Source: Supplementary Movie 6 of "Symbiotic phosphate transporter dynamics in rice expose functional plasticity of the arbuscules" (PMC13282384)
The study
Arbuscular mycorrhizal fungi grow branched structures, arbuscules, inside root cortex cells. The plant's peri-arbuscular membrane envelops each one, and phosphate crosses it into the plant cell. The authors follow the rice phosphate transporter PT11 in living roots with fluorescent reporters.

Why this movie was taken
It is one of several timelapses following individual arbuscules in a living root. The rice carries pSCAMP:eGFP-SCAMP and pPT11:PT11-mRFP1, is colonised by Rhizophagus irregularis, and grows in an AMSlide chamber for non-invasive confocal imaging. Green is eGFP-SCAMP, a membrane protein used to mark the peri-arbuscular membrane and stage arbuscules; it can also label the plasma membrane. Magenta is PT11-mRFP1, plus autofluorescence. The fungus itself carries no label. Single panel, channels merged. Images every 2 h; the printed clock runs from 0 to 50 hours (the legend says 52). The file has 78 frames, so each time point probably spans about three. Scale bar 20 µm.

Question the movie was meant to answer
When and where is PT11 signal seen in cells with arbuscules, relative to the membrane marker, and how do individual arbuscules change over time?

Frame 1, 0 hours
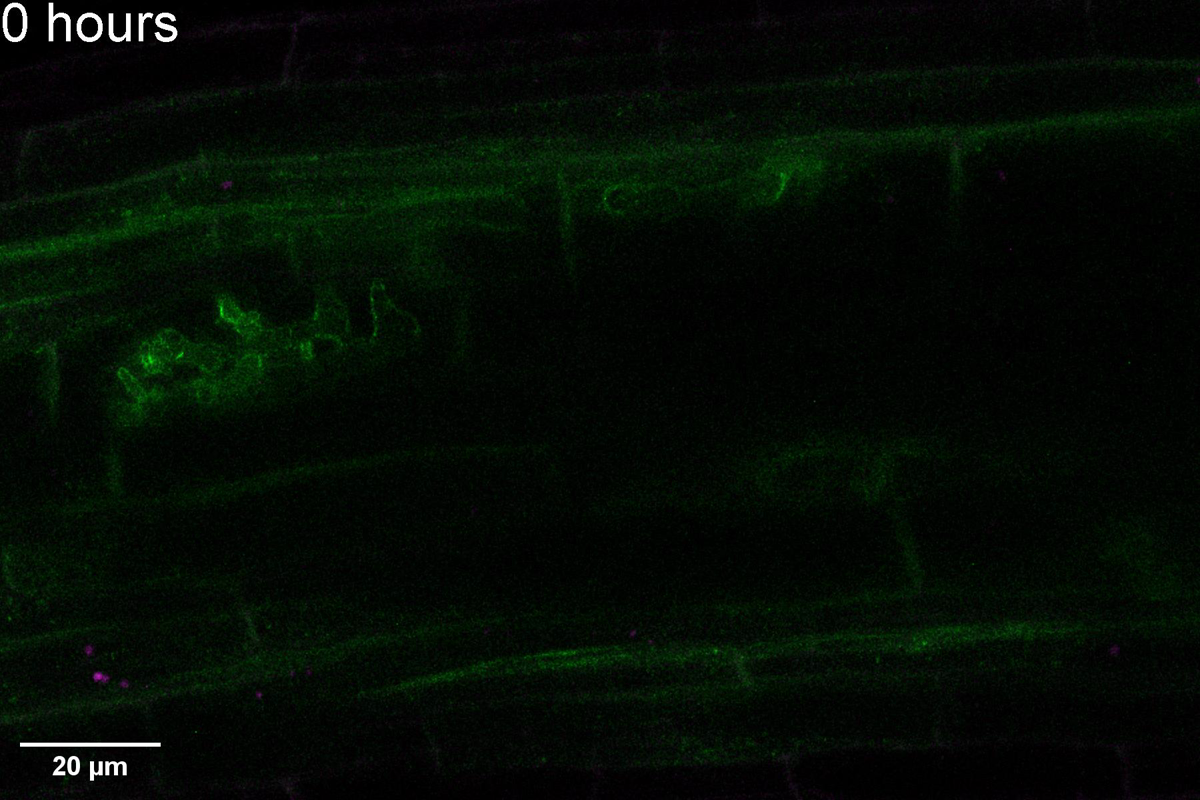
In this living rice root, elongated cortex cells host *Rhizophagus irregularis*, which grows between them and then branches inside individual cells without breaching their plasma membranes. Each host cell builds new peri-arbuscular membrane around the branches, so the unlabelled fungus shows up only as the space the membrane encloses. In arbuscular mycorrhiza generally, the fungus releases phosphate into the narrow gap beneath this membrane and plant transporters such as PT11 carry it into the cell with protons, while the plant supplies lipids and sugars in return. Arbuscules last only days before collapsing, so the film can ask when PT11 joins the membrane and how long it stays.

At time zero, one cortex cell already surrounds a branching arbuscule: eGFP-SCAMP traces lobed, finger-like outlines over roughly 40 µm along part of the cell, leaving much of its volume unoccupied. The coarse branches suggest an arbuscule still developing, though finer ones could be unresolved or out of focus. No PT11-mRFP1 is detectable along these outlines, so SCAMP-marked membrane is present before visible PT11 here, or after its loss if the arbuscule is older than it looks. The few PT11-channel spots lie away from it and are probably autofluorescence. A nearby cell shows small SCAMP-lined loops, and a cell in a separate, dimmer file holds a faint arched SCAMP outline; both could be early fungal entries. Fainter SCAMP follows the cell borders, consistent with plasma membrane.

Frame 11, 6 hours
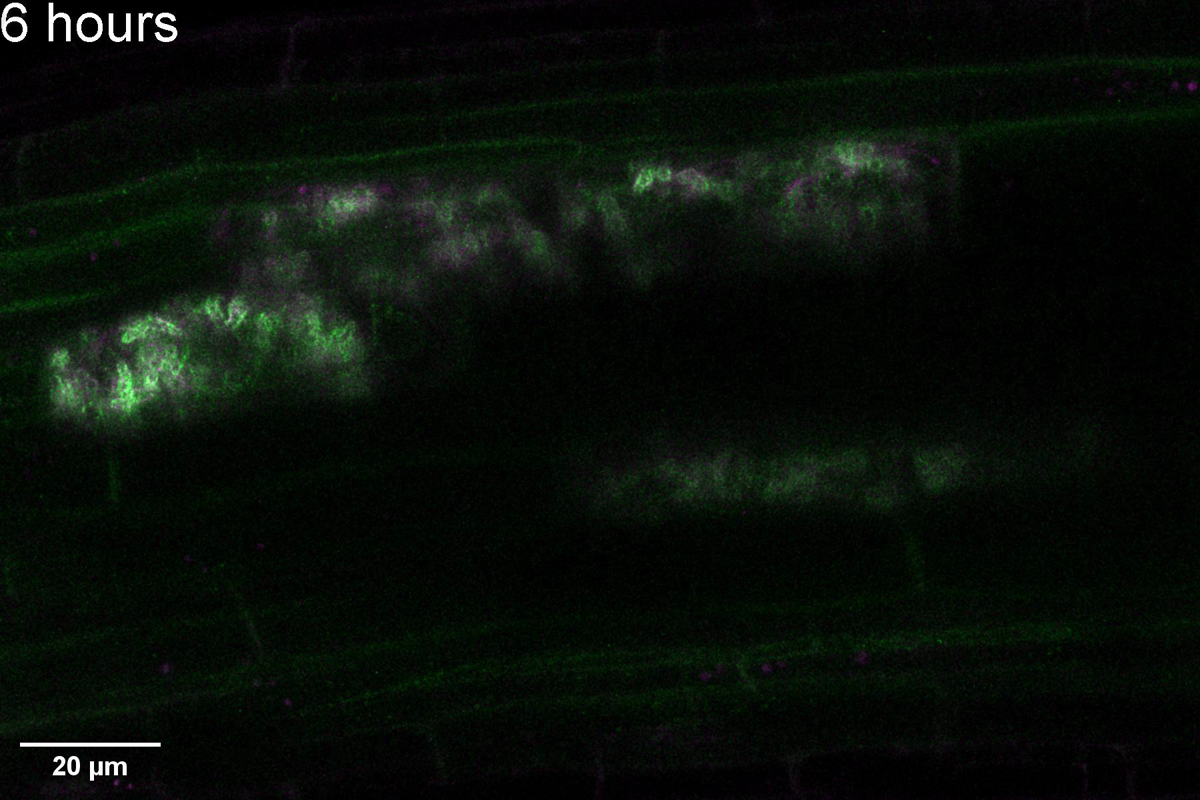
The host cells are now loading PT11 onto newly built peri-arbuscular membrane as their arbuscules branch more finely. In the first cell, SCAMP outlines multiply into small, crowded loops by 2 hours, with only a trace of PT11 signal just above background. By 4 hours PT11-mRFP1 overlaps SCAMP across much of the arbuscule, and it is stronger at 6 hours. This order supports a developing arbuscule at time zero and argues against earlier PT11 loss. The large, smooth loops at its inner end carry SCAMP but no visible PT11 at 4 hours, then fade or leave focus. They may be coarse trunk or hyphal membrane; in other work, symbiotic phosphate transporters characterise the membrane of the fine branches (PMC7145992).

The cell with early loops and other cortex cells nearby also fill with SCAMP-marked arbuscules and gain PT11. In some of them both markers emerge between the same two images, so SCAMP's lead is short, a few hours at most. Probably PT11 expression switches on during branching, so secretion delivers it to the membrane being added, though focal drift may exaggerate the abruptness.

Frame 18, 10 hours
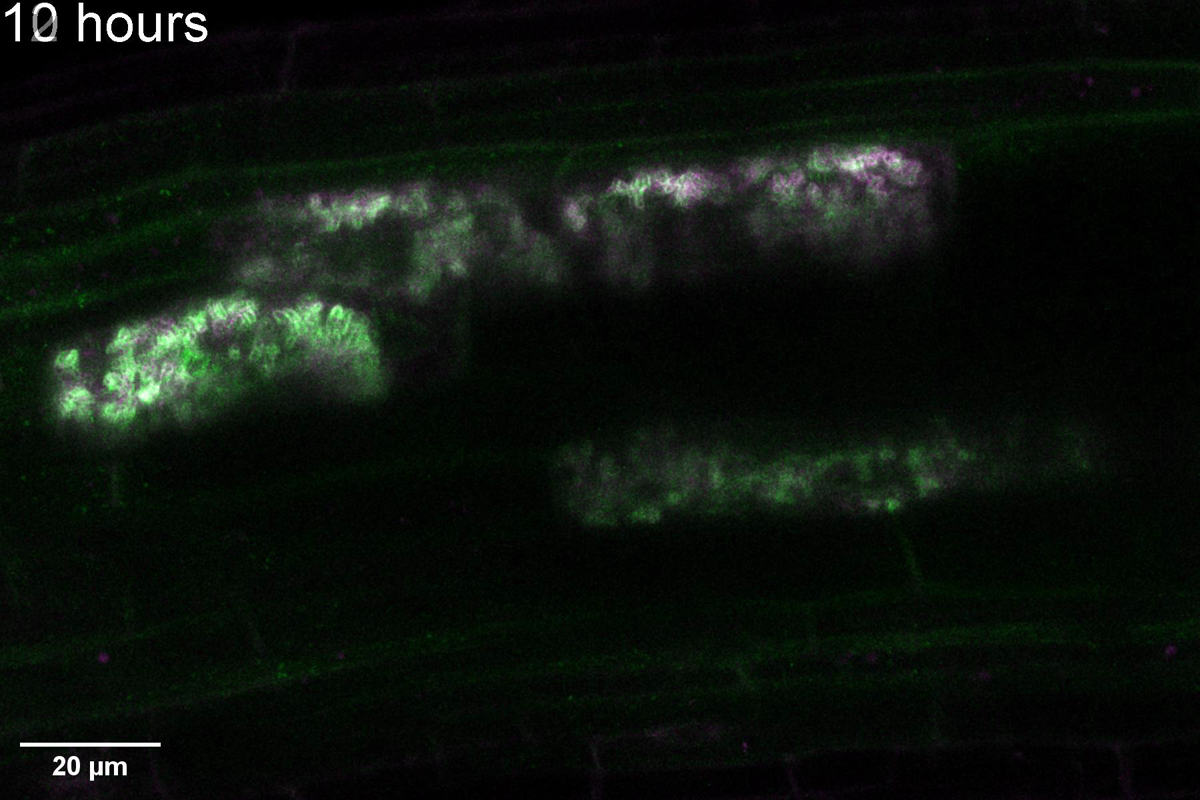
The host cells keep enlarging the peri-arbuscular membrane and adding PT11 to it, so the exchange surface is probably still growing. In the brightest arbuscule, separate clusters of SCAMP loops become a nearly continuous crowd of rounded, hollow outlines about 2 µm wide, each probably membrane wrapped around an unlabelled fine branch. Its overall extent barely changes, so the fungus appears to be filling in space it already occupies. The arbuscule in the separate, deeper-lying cell file gains small loops and reaches slightly farther along its cell, although a focus shift could contribute.

PT11 does not rise equally everywhere. It becomes strongest relative to SCAMP in the arbuscules farther along the upper file, while SCAMP dominates in the brightest one. Neighbouring cells may therefore be at different stages, or simply differ in expression. Cell borders retain faint SCAMP without clear PT11 even as arbuscule PT11 strengthens, which fits targeting to the peri-arbuscular membrane. No arbuscule is visibly collapsing.

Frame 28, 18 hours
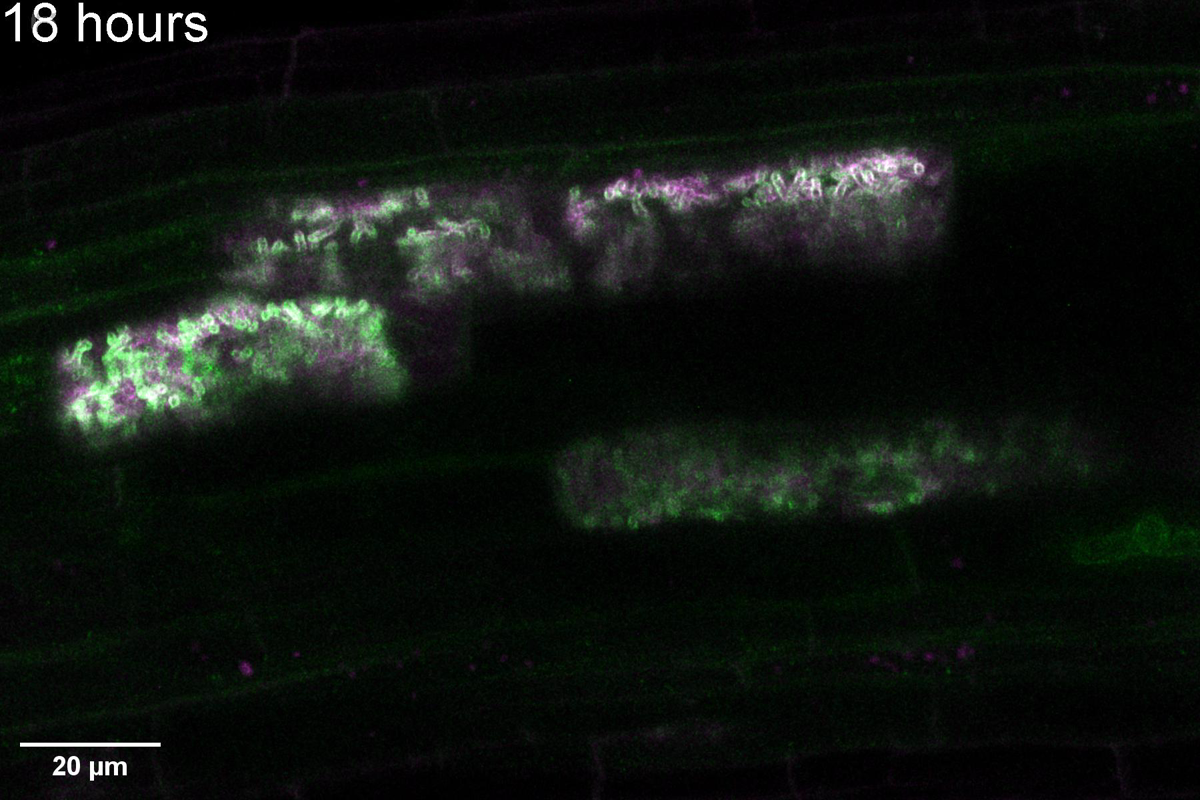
The established arbuscules now look mature rather than fast-growing: the host cells maintain the peri-arbuscular membrane and PT11 keeps gaining on it. The brightest arbuscule extends only a few micrometres at one end, while PT11 rises among its crowded branches, so it is less SCAMP-dominated than at 10 hours. The sharpest SCAMP outlines sit on rounded branch ends at the arbuscule's edge, with PT11 stronger between them. These ends may carry the newest membrane, not yet filled with PT11, though unresolved fine branches could look similar. In the upper file PT11 also strengthens, locally exceeding SCAMP. Finger-like branches appear there by 16 hours, from growth or a focus shift.

The unoccupied end of the brightest arbuscule's cell has meanwhile filled with an even PT11-channel haze, rising steadily since about 6 hours, stopping at the end wall and with little matching SCAMP. Some PT11, or its mRFP1 tag, may already be passing into the vacuole, although autofluorescence is possible.

Near the far end of the deeper arbuscule, another cell gains a SCAMP-marked structure, faint around 14–16 hours and clear by 18, without visible PT11. It is probably an early fungal entry, although cytoplasm around a nucleus could look alike. Staggered colonisation would explain this contrast. No arbuscule is collapsing.

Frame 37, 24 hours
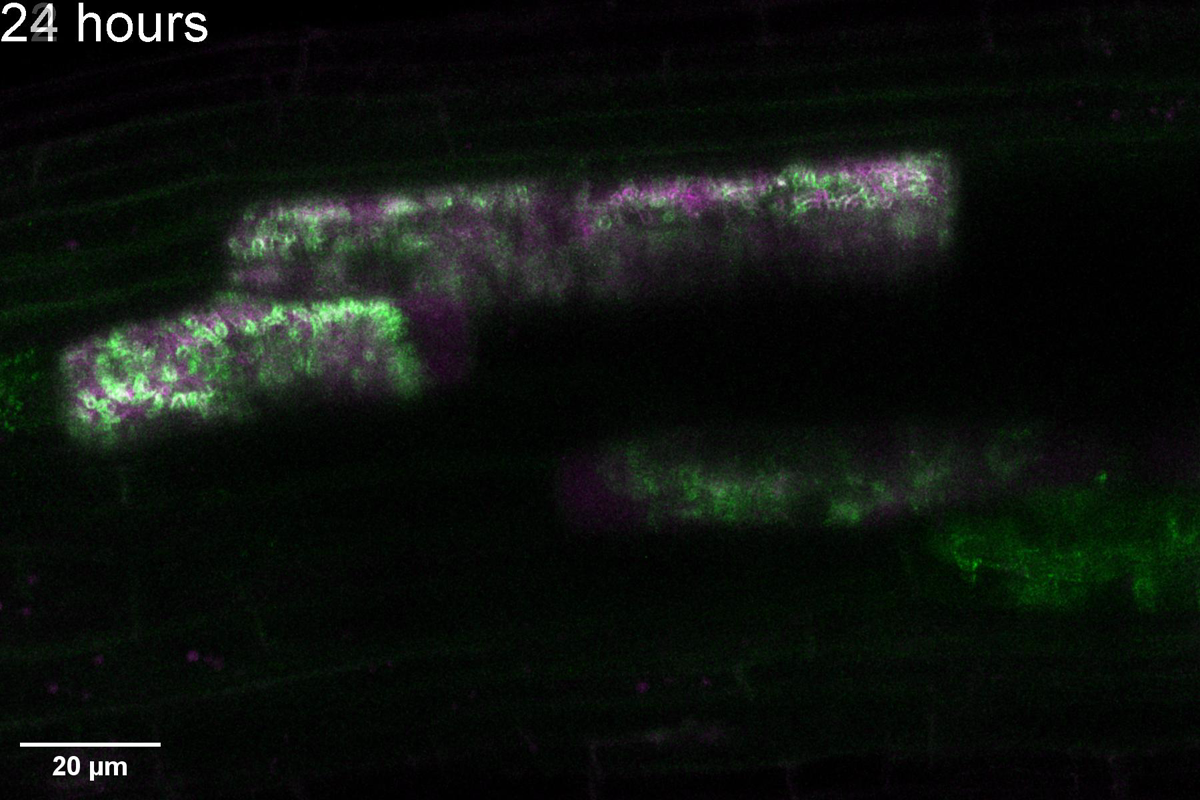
The host cells now diverge: one arbuscule appears to be shrinking while another forms. In the deeper file, SCAMP-lined branches withdraw by about 10 µm from one end of the cell between 20 and 24 hours, and by a similar distance at the other end. Diffuse PT11-channel signal is left in both vacated ends, at the first right up to the cell boundary, so drift alone is an unlikely cause. The haze in the unoccupied part of the brightest arbuscule's cell also strengthens, although its branches persist and even advance slightly. The haze is probably vacuolar: mRFP1 tolerates acid and resists proteolysis better than GFP (PMC6032295), so it could report PT11 turnover during both maintenance and collapse, but autofluorescence remains possible.

Beyond the shrinking arbuscule, the late SCAMP-marked structure lengthens, sprouts short side projections by 22 hours and broadens into a meshwork by 24, supporting fungal entry and branching. It still shows no clear PT11, repeating the membrane-first order. The upper-file arbuscules keep PT11 and become more continuous.

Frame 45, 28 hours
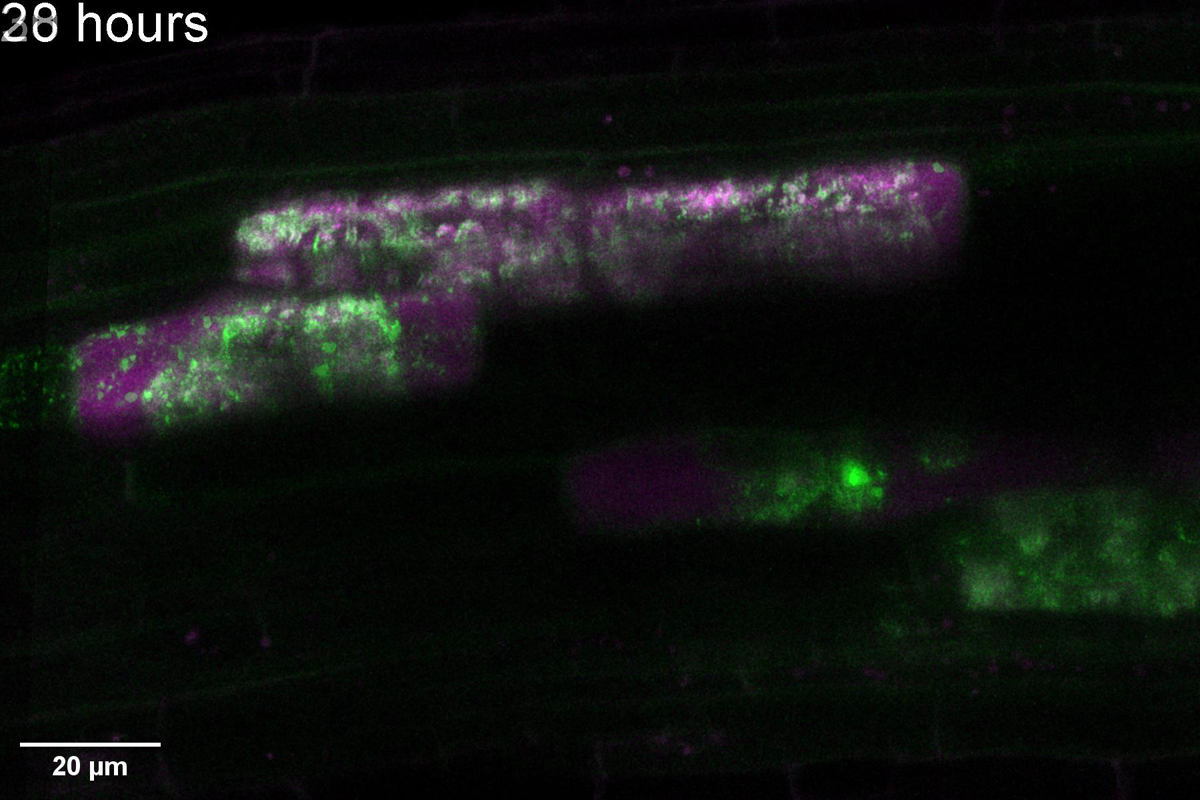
The host cells are now dismantling two arbuscules while a third matures. The brightest arbuscule, still full of hollow loops at 24 hours, starts to retract by 26, and by 28 its branches have withdrawn about 10 µm from one cell end. Many remaining outlines turn into compact dots, probably as fine branches collapse. PT11-channel haze fills the vacated space as the branches leave, strengthening the case for PT11-mRFP1 passing into the vacuole. Scattered SCAMP bodies there may be endosomes or membrane fragments; similar SCAMP-only dots crowd the next cell of the file, where no arbuscule is visible, so dots alone do not prove breakdown. Neighbouring upper-file branches persist, although haze now appears at the file's far end, perhaps an early retreat.

The deeper arbuscule shrinks from both ends to less than half its length. Its remnant condenses around a bright SCAMP clump with little PT11, so SCAMP seems to outlast the transporter on this membrane.

The youngest arbuscule becomes a dense meshwork by 26 hours, when PT11 first rises faintly above background, and by 28 PT11 clearly overlaps its SCAMP, about 8-10 hours after the structure became clear. Loading and loss therefore do not follow a single root-wide signal.

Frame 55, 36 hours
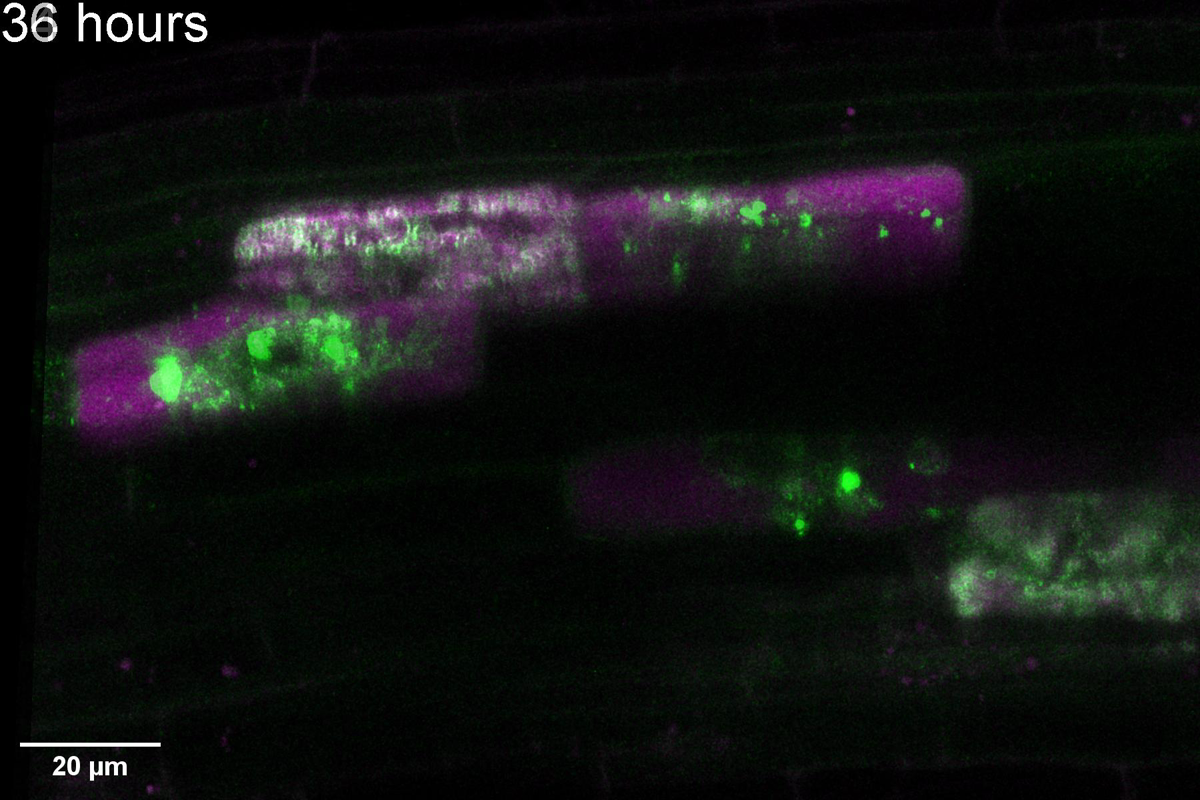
The host cells take three arbuscules through collapse while the youngest continues to mature. In the brightest one, SCAMP outlines break into scattered bodies by 30 hours. A large clump then forms beside the vacated end by 32-34 hours, and more gather by 36, probably as fungal branches collapse and their surrounding membrane condenses. The clumps show little PT11 beyond the haze that fills the vacated cell space, strengthening the view that the transporter leaves before the SCAMP-marked membrane. Autofluorescence of dying fungus could add to the clumps' brightness.

The far upper-file cell confirms the early retreat suspected at 28 hours: haze spreads from its far end, the last PT11-rich patches of 30-32 hours disappear and SCAMP bodies remain. Its neighbour across the end wall keeps a branched, PT11-loaded arbuscule, so collapse is controlled cell by cell or branch system by branch system. The deeper arbuscule is reduced to a few compact remnants.

The youngest arbuscule gains PT11, especially along one side, as its SCAMP meshwork persists. In the file beside it, a faint, elongated structure carrying both SCAMP and PT11 rises from about 30 hours and is distinct by 34-36, probably another arbuscule developing or entering focus.

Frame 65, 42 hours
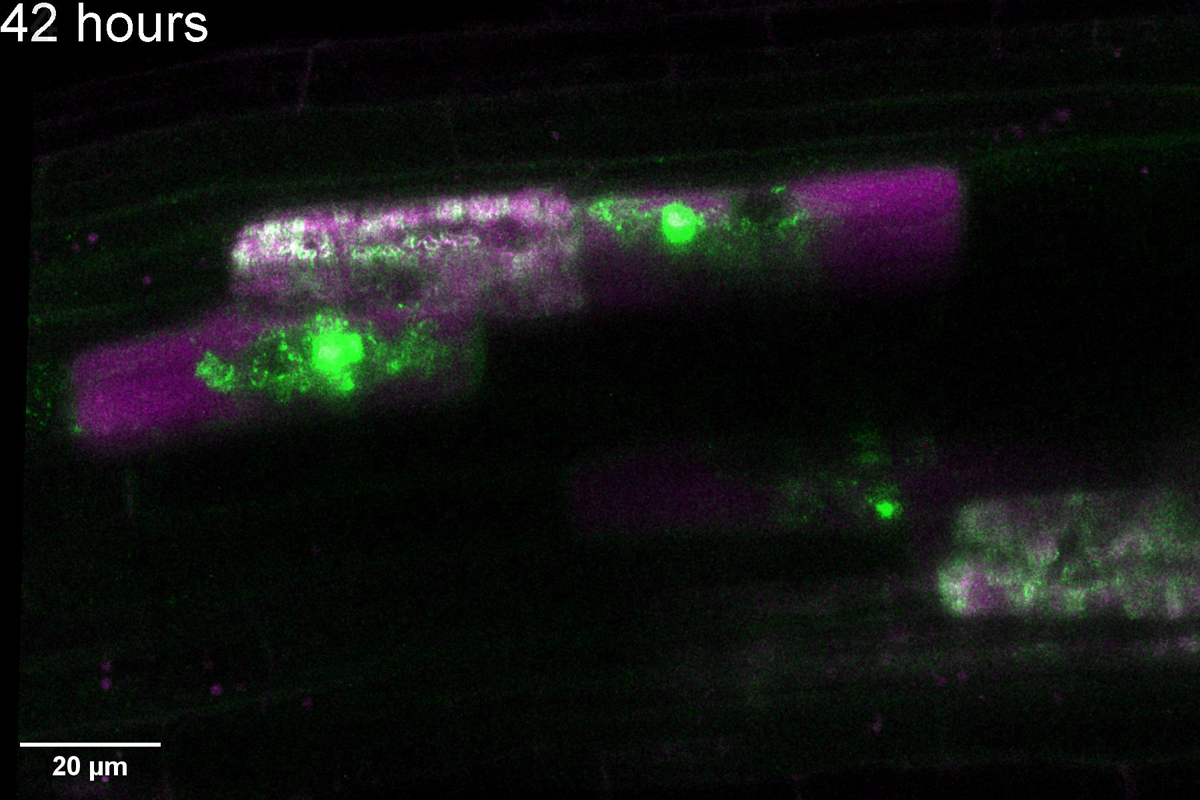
The collapsing host cells are consolidating the membrane-rich remains of their arbuscules. In the brightest one, the clump beside the vacated end has left its place by 38 hours and a similar-sized body lies about 10 µm farther in; the several bodies of 38-40 hours then give way to a single dominant mass about 9 µm across by 42, with SCAMP granules still around it. The far upper-file cell follows: small bodies yield to a clump by 40 hours, and by 42 a clump lies roughly 15 µm nearer the shared end wall. Such rearrangement between 2-hour images suggests fusion, transport or rapid clearance, so some clumps are probably mobile host membrane bodies rather than fixed fungal stubs.

The clump of 38-40 hours has a strong PT11-channel core, and weaker cores remain in the large masses at 42, so exclusion of PT11 is not absolute, although dying-fungus autofluorescence is equally possible. Haze persists in the vacated spaces.

The upper-file neighbour keeps winding SCAMP outlines and strong PT11, and the youngest arbuscule keeps its PT11-bearing meshwork: neither is collapsing. The structure in the file beside the youngest slowly gains both markers.

